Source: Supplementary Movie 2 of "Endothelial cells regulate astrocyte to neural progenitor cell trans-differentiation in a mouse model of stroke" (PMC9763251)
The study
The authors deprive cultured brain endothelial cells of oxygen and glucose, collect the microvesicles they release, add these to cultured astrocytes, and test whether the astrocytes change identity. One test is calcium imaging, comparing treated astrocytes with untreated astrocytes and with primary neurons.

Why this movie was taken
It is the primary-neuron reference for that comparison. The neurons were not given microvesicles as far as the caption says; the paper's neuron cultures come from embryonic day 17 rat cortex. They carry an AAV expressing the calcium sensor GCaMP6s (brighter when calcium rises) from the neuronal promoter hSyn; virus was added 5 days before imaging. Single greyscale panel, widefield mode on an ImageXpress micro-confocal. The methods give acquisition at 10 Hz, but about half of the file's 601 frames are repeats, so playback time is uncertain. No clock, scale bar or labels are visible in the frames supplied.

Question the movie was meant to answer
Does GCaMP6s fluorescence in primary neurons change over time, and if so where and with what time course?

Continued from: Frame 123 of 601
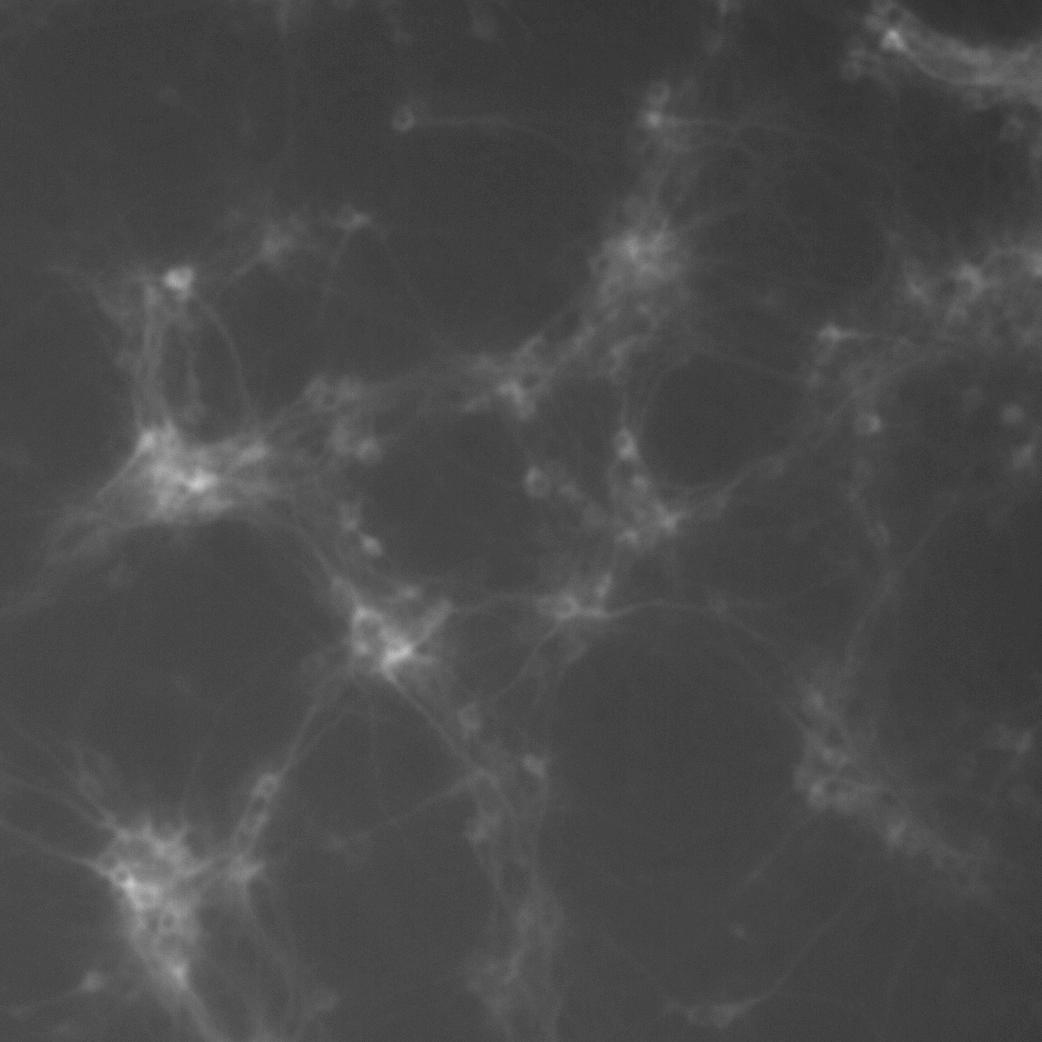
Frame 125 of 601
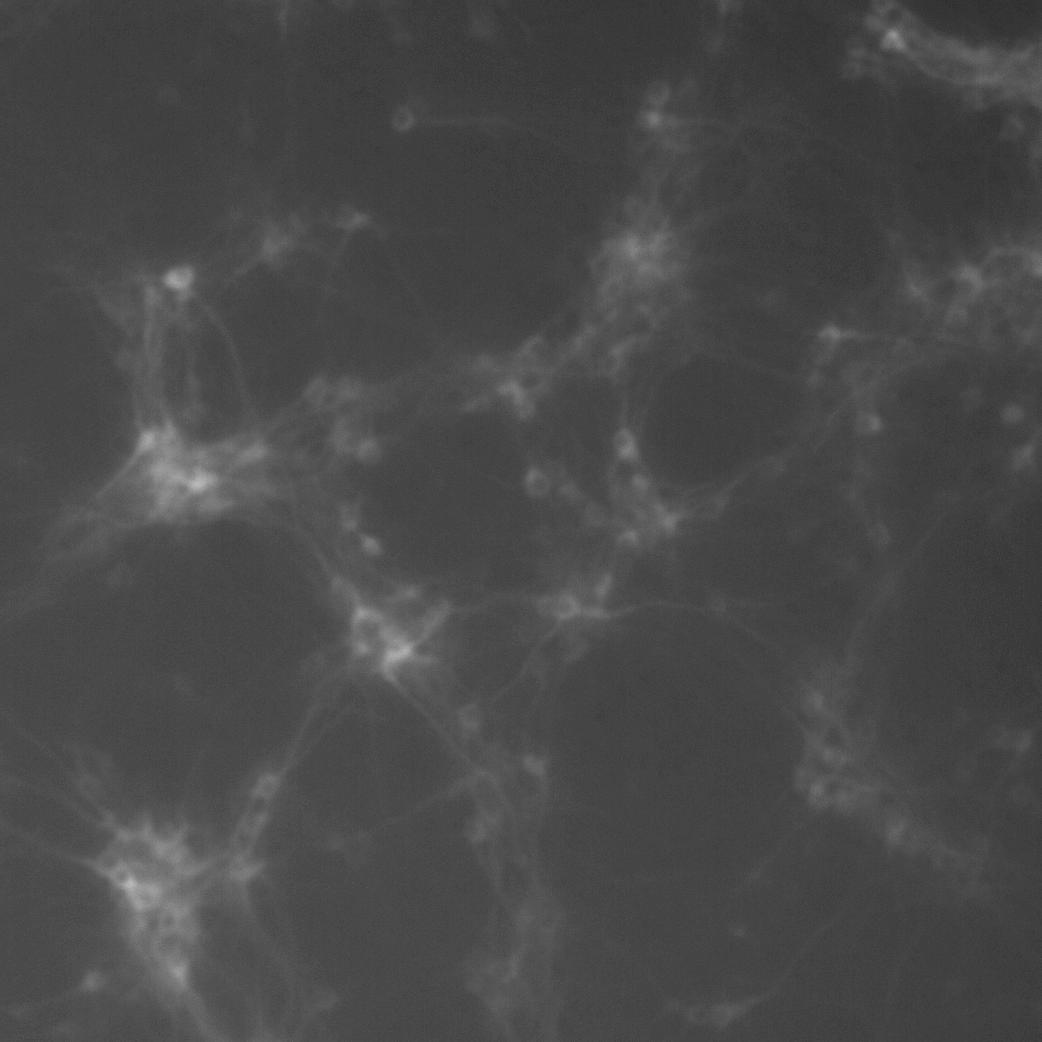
The neurons keep recovering, with calcium falling in somata as well as neurites. The fibres and strands have now lost about half of their rise, and the row of cells beside the lower-left cluster nearly as much. The dense clusters have lost more than a third. The ring-shaped soma in the central gap still keeps most of its signal, and the upper soma stays ahead of its fading process. Somatic calcium is therefore lagging, not being held up.

The fall is gradual and shared across the network, whereas the rise took only two steps. That asymmetry fits brief, synchronous calcium entry followed by slower removal through pumps, sodium-calcium exchange and uptake into stores, with slow calcium release from GCaMP6s stretching the tail. No cluster rekindles. In other cortical cultures, vesicle depletion and calcium-activated potassium currents help end bursts; either could be restraining firing here, but fluorescence alone cannot show it.

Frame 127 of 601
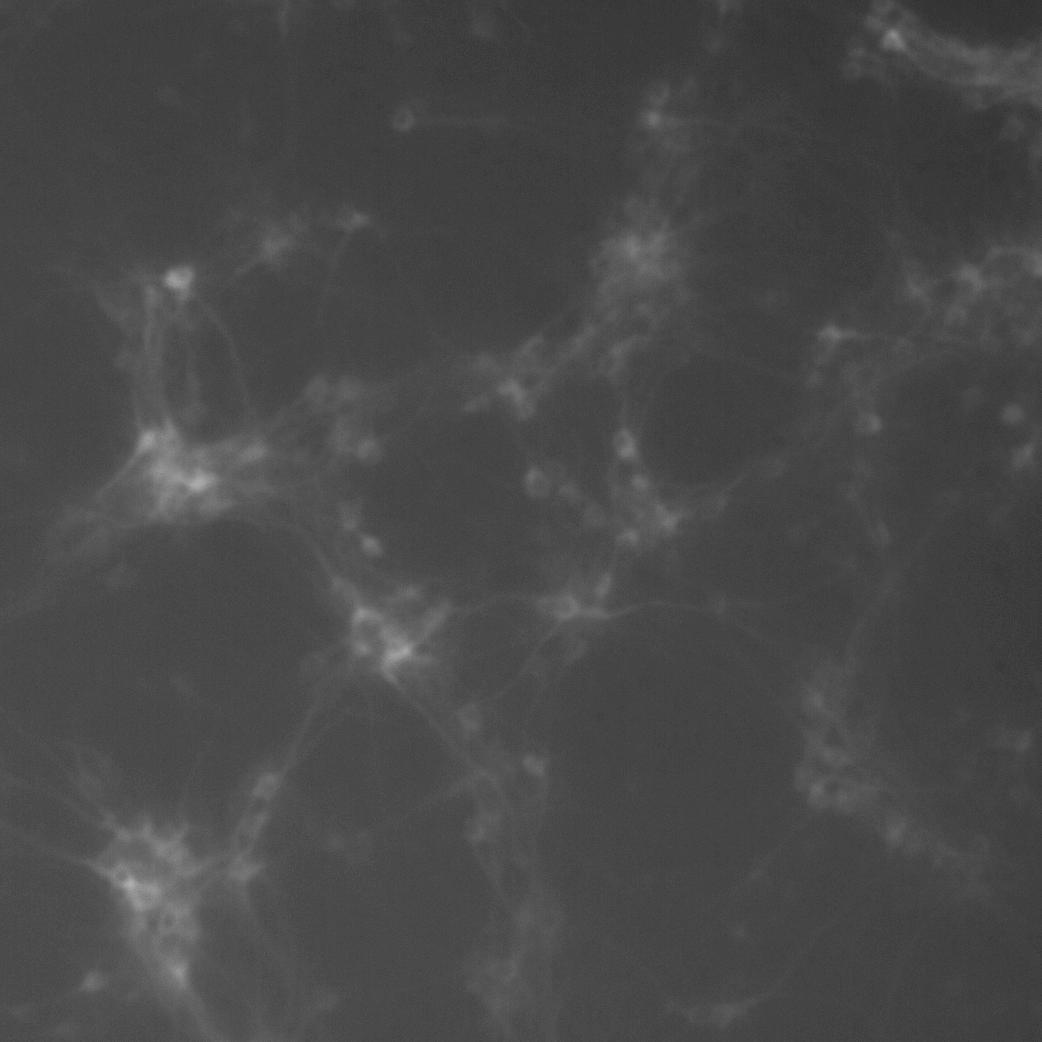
The neurons are still clearing calcium, and the decline now shows in somata throughout the network. The row of cells beside the lower-left cluster dims again, and the ring-shaped soma in the central gap loses contrast between its rim and its dark centre. Rim and centre both fall, so the simplest reading is cytosolic GCaMP6s around the nucleus fading toward the out-of-focus haze. Calcium entering the nucleus late could slow the fall at the centre if some sensor is there, so I would not claim a nuclear signal.

The upper soma keeps outlasting its process, now traceable over a shorter length, so the somatic lag still holds. Dense clusters are down to about half of their rise, falling together with the cells around them. The compact body above the left cluster is the clear laggard, keeping about three-quarters of its rise. No cluster rekindles: removal still exceeds entry, but the sensor remains well above its pre-burst level, so recovery is far from complete.

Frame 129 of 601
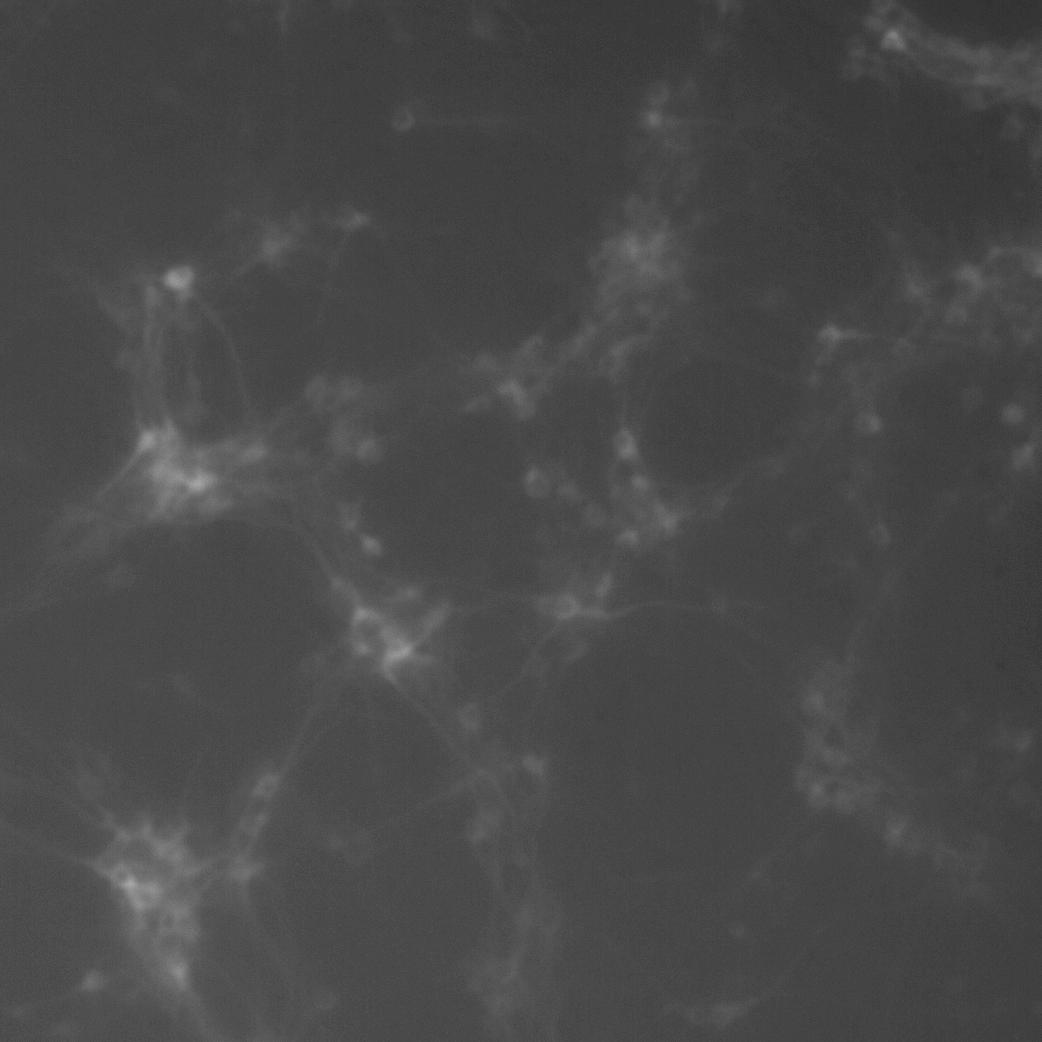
The neurons are still returning toward rest, and somatic calcium is now clearly falling along with neurite calcium. The upper soma, which has been outlasting its process, dims to a faint ring at half of its rise, while a weak trace of the process, at about a third, remains. The neurite-first order in this cell is therefore a lag of 0.1-0.2 s, if the 10 Hz rate holds. Its dark centre persists, giving no sign of calcium-bound sensor filling the nucleus there.

The strand running from the central-left cluster to the row of cells below it is among the fastest to fade, and that row softens again. The dense clusters have passed their half-way point about 0.4-0.45 s after the peak, between the strands at about 0.3 s and the slowest isolated somata. Their many overlapping somata and neurites probably average the two. Nothing rekindles, so the tail fits continued calcium extrusion and slow GCaMP6s unbinding without detectable new firing.

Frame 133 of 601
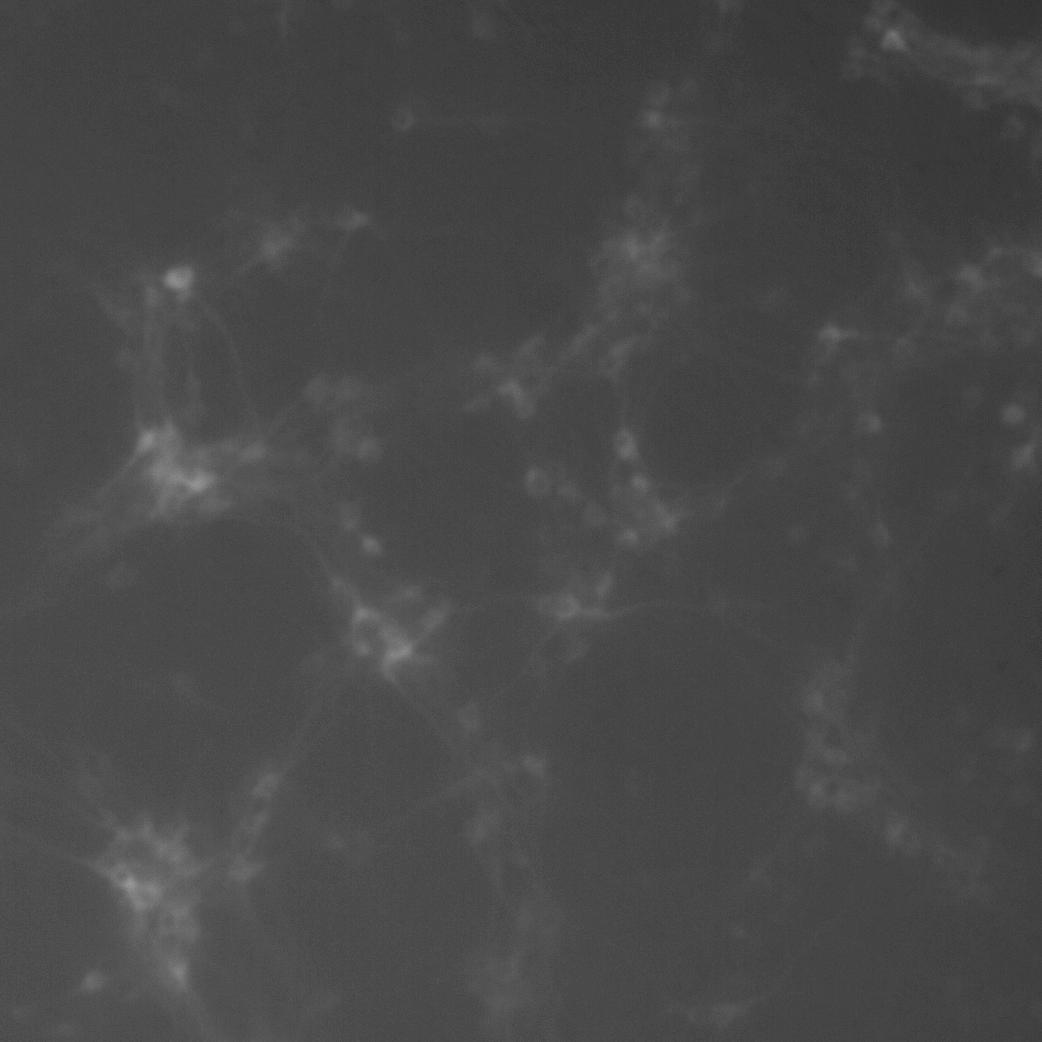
The neurons are still clearing the calcium that entered during the burst, and the network is moving closer to rest without refiring. Neurites joining the clusters keep fading, including the long fibre leaving the small central cluster and the strands below the ring-shaped cells. The row of cells beside the lower-left cluster dims with them. The upper soma keeps about a third of its rise and its process about a fifth, so the soma still trails.

The compact body above the left cluster is falling too, but more slowly than its neighbours, and still holds about half of its rise. It probably took in a larger calcium load or clears it more slowly. The round body near the right edge holds steady while the burst cells fall, which argues against bleaching or a lamp change and points to falling calcium in the cells that burst. Recovery is incomplete, because the upper soma, invisible before the burst, can still be seen. If the stated 10 Hz rate holds, only about 0.6-0.7 s has passed since the peak, and GCaMP6s often takes longer than that to decay fully in other neurons, so the sensor probably trails calcium itself.

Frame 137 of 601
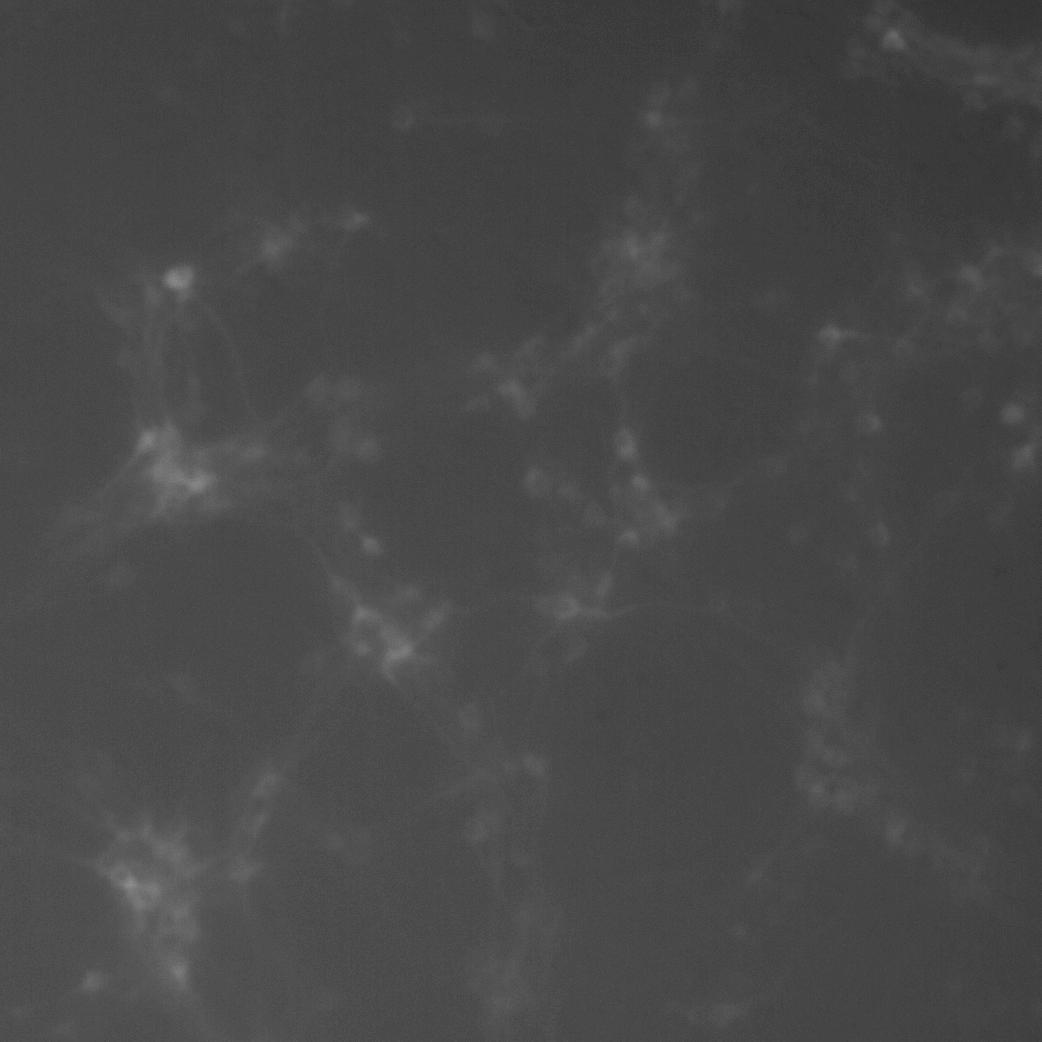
The neurons continue clearing their burst calcium, and even the well-defined somata are now losing the contrast that set them apart. The upper soma fades from a thin ring to a faint smudge, and the ring-shaped cell in the central gap becomes an even, dimmer patch. Because their rims dim rather than their centres brightening, the simplest reading is cytosolic GCaMP6s fading toward the haze, not calcium-bound sensor filling the nucleus.

The strands linking the central-left cluster to the row of cells below it fade further, as does the fibre from the small central cluster; these have lost nearly nine-tenths of their rise, while the ring-shaped and upper somata still keep about a quarter of theirs. The neurite-first order therefore holds to the end of the decay, even though a trace of the upper process can still be followed. The compact body above the left cluster keeps the most, about two-fifths. The round bodies near the right edge barely change, so falling calcium still explains this better than bleaching. No cluster refires, but these remnants show that recovery is incomplete, probably because residual calcium and slow sensor unbinding both prolong the tail.

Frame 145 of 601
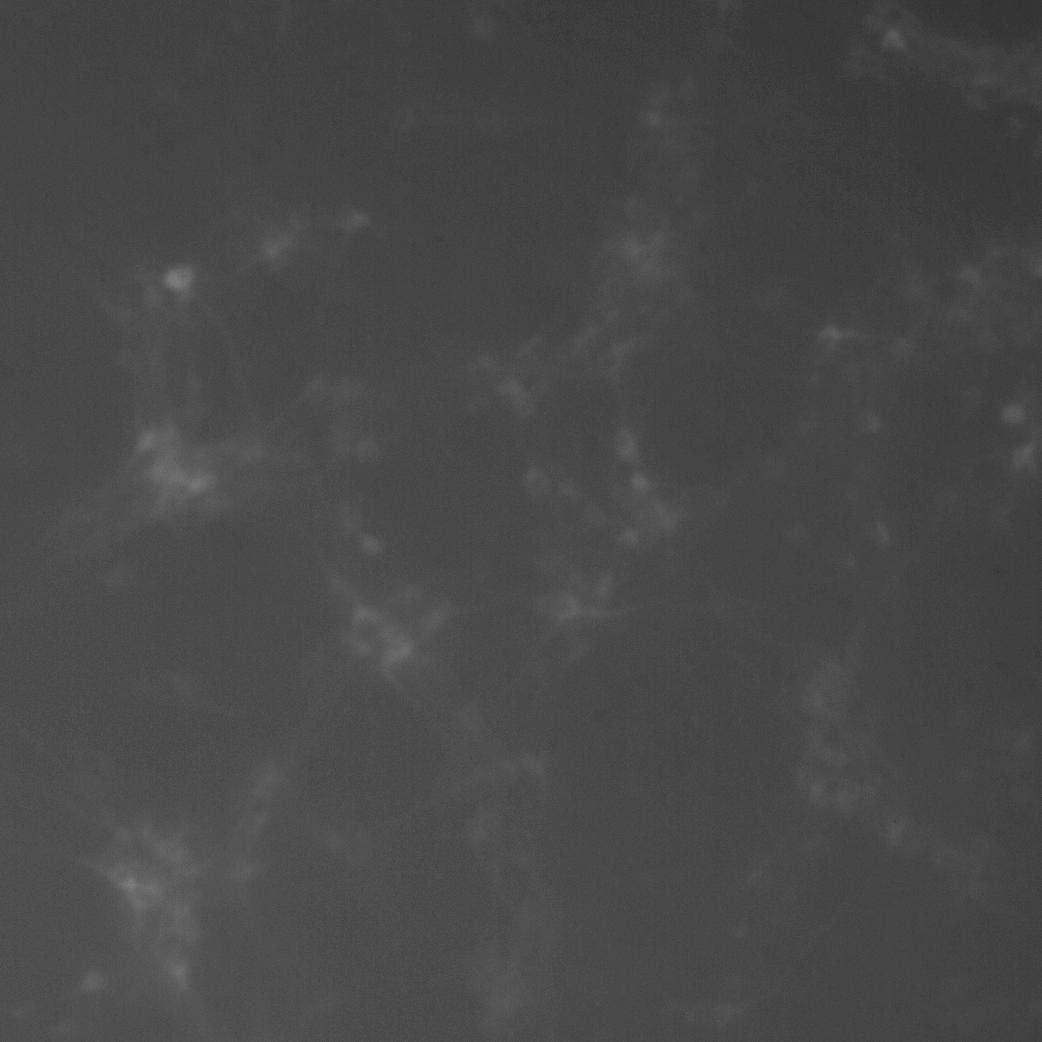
The neurons are nearing rest, and even the dense clusters have cleared most of their burst calcium. The left, central-left and lower-left clusters have shed nearly nine-tenths of their rise, in step with most of the network, so no calcium entry persists there. The long fibre from the small central cluster has almost vanished, and the upper soma and its process are barely detectable.

The compact body above the left cluster is still dimming and keeps more of its signal than its neighbours, nearly a third of its rise, as does a small soma near the lower left edge. Their slow decline probably reflects a larger somatic calcium load or slower clearance. The round bodies near the right edge change little, so bleaching or a lamp change still does not explain the fall. Some small spots in the central chain also persist, perhaps because they were already bright at rest.

If the 10 Hz rate holds, about 1.2 s has passed since the peak, a plausible decay for GCaMP6s after a burst in other neurons. Nothing refires. With the cluster outlines still visible, residual calcium and resting sensor fluorescence cannot yet be separated.

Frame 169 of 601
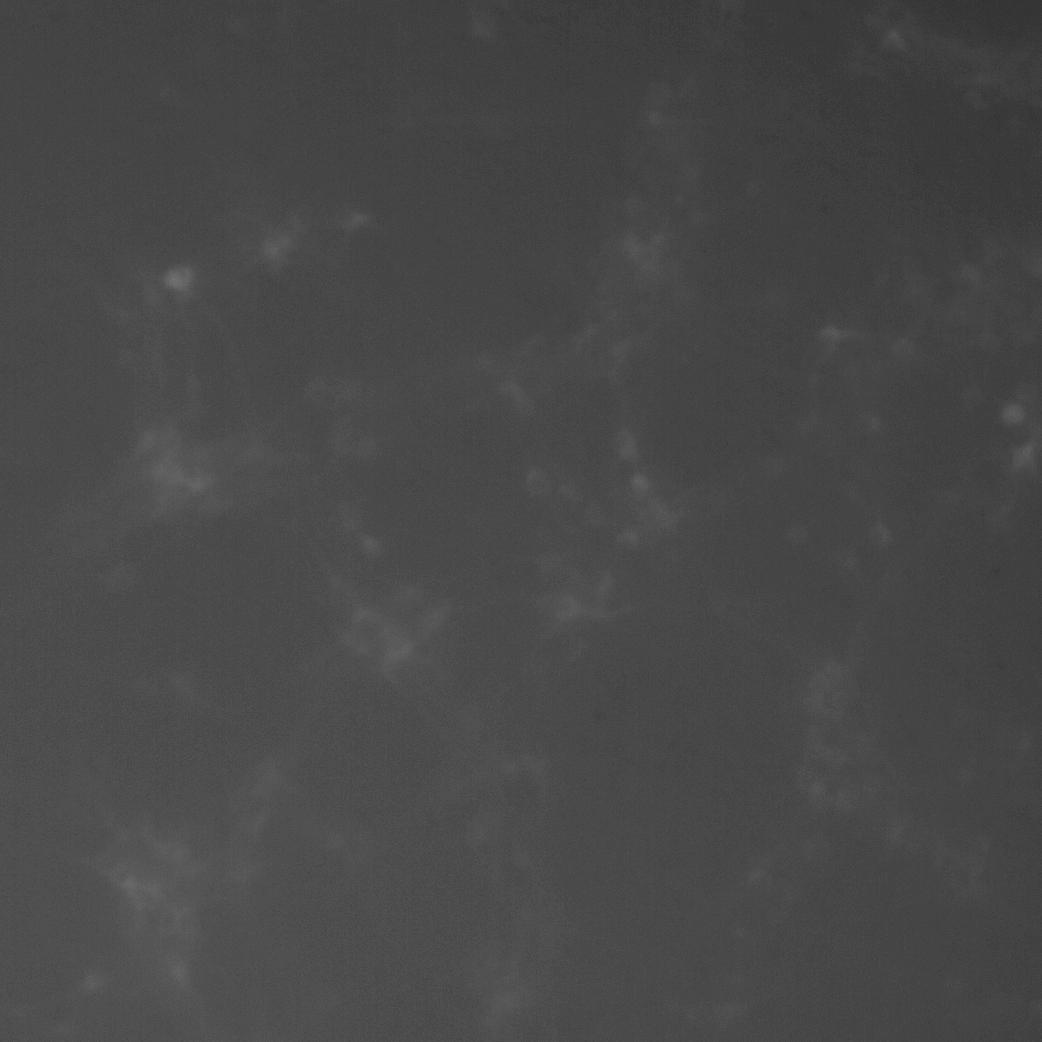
The neurons have almost finished clearing the burst calcium, and the fall is slowing as they approach rest. The left and lower-left clusters lose most of their remaining contrast in the first half of this interval, then change little. The upper soma and its process, invisible before the burst, have disappeared again, as has the long fibre from the small central cluster. A decelerating tail fits removal in proportion to the excess calcium, with GCaMP6s unbinding probably setting much of the pace.

The compact body above the left cluster is the last to recover. It loses well over half of its remaining excess here yet is still above its pre-burst level, completing the picture of a neuron that burst with the rest and clears calcium slowly. The round bodies near the right edge still hold steady, so bleaching remains a poor explanation. The dim cluster outlines now probably owe more to resting sensor fluorescence than to residual calcium.

Nothing refires. If the 10 Hz rate holds, about 2.4 s has passed since the peak, so the network is probably entering another pause between bursts.

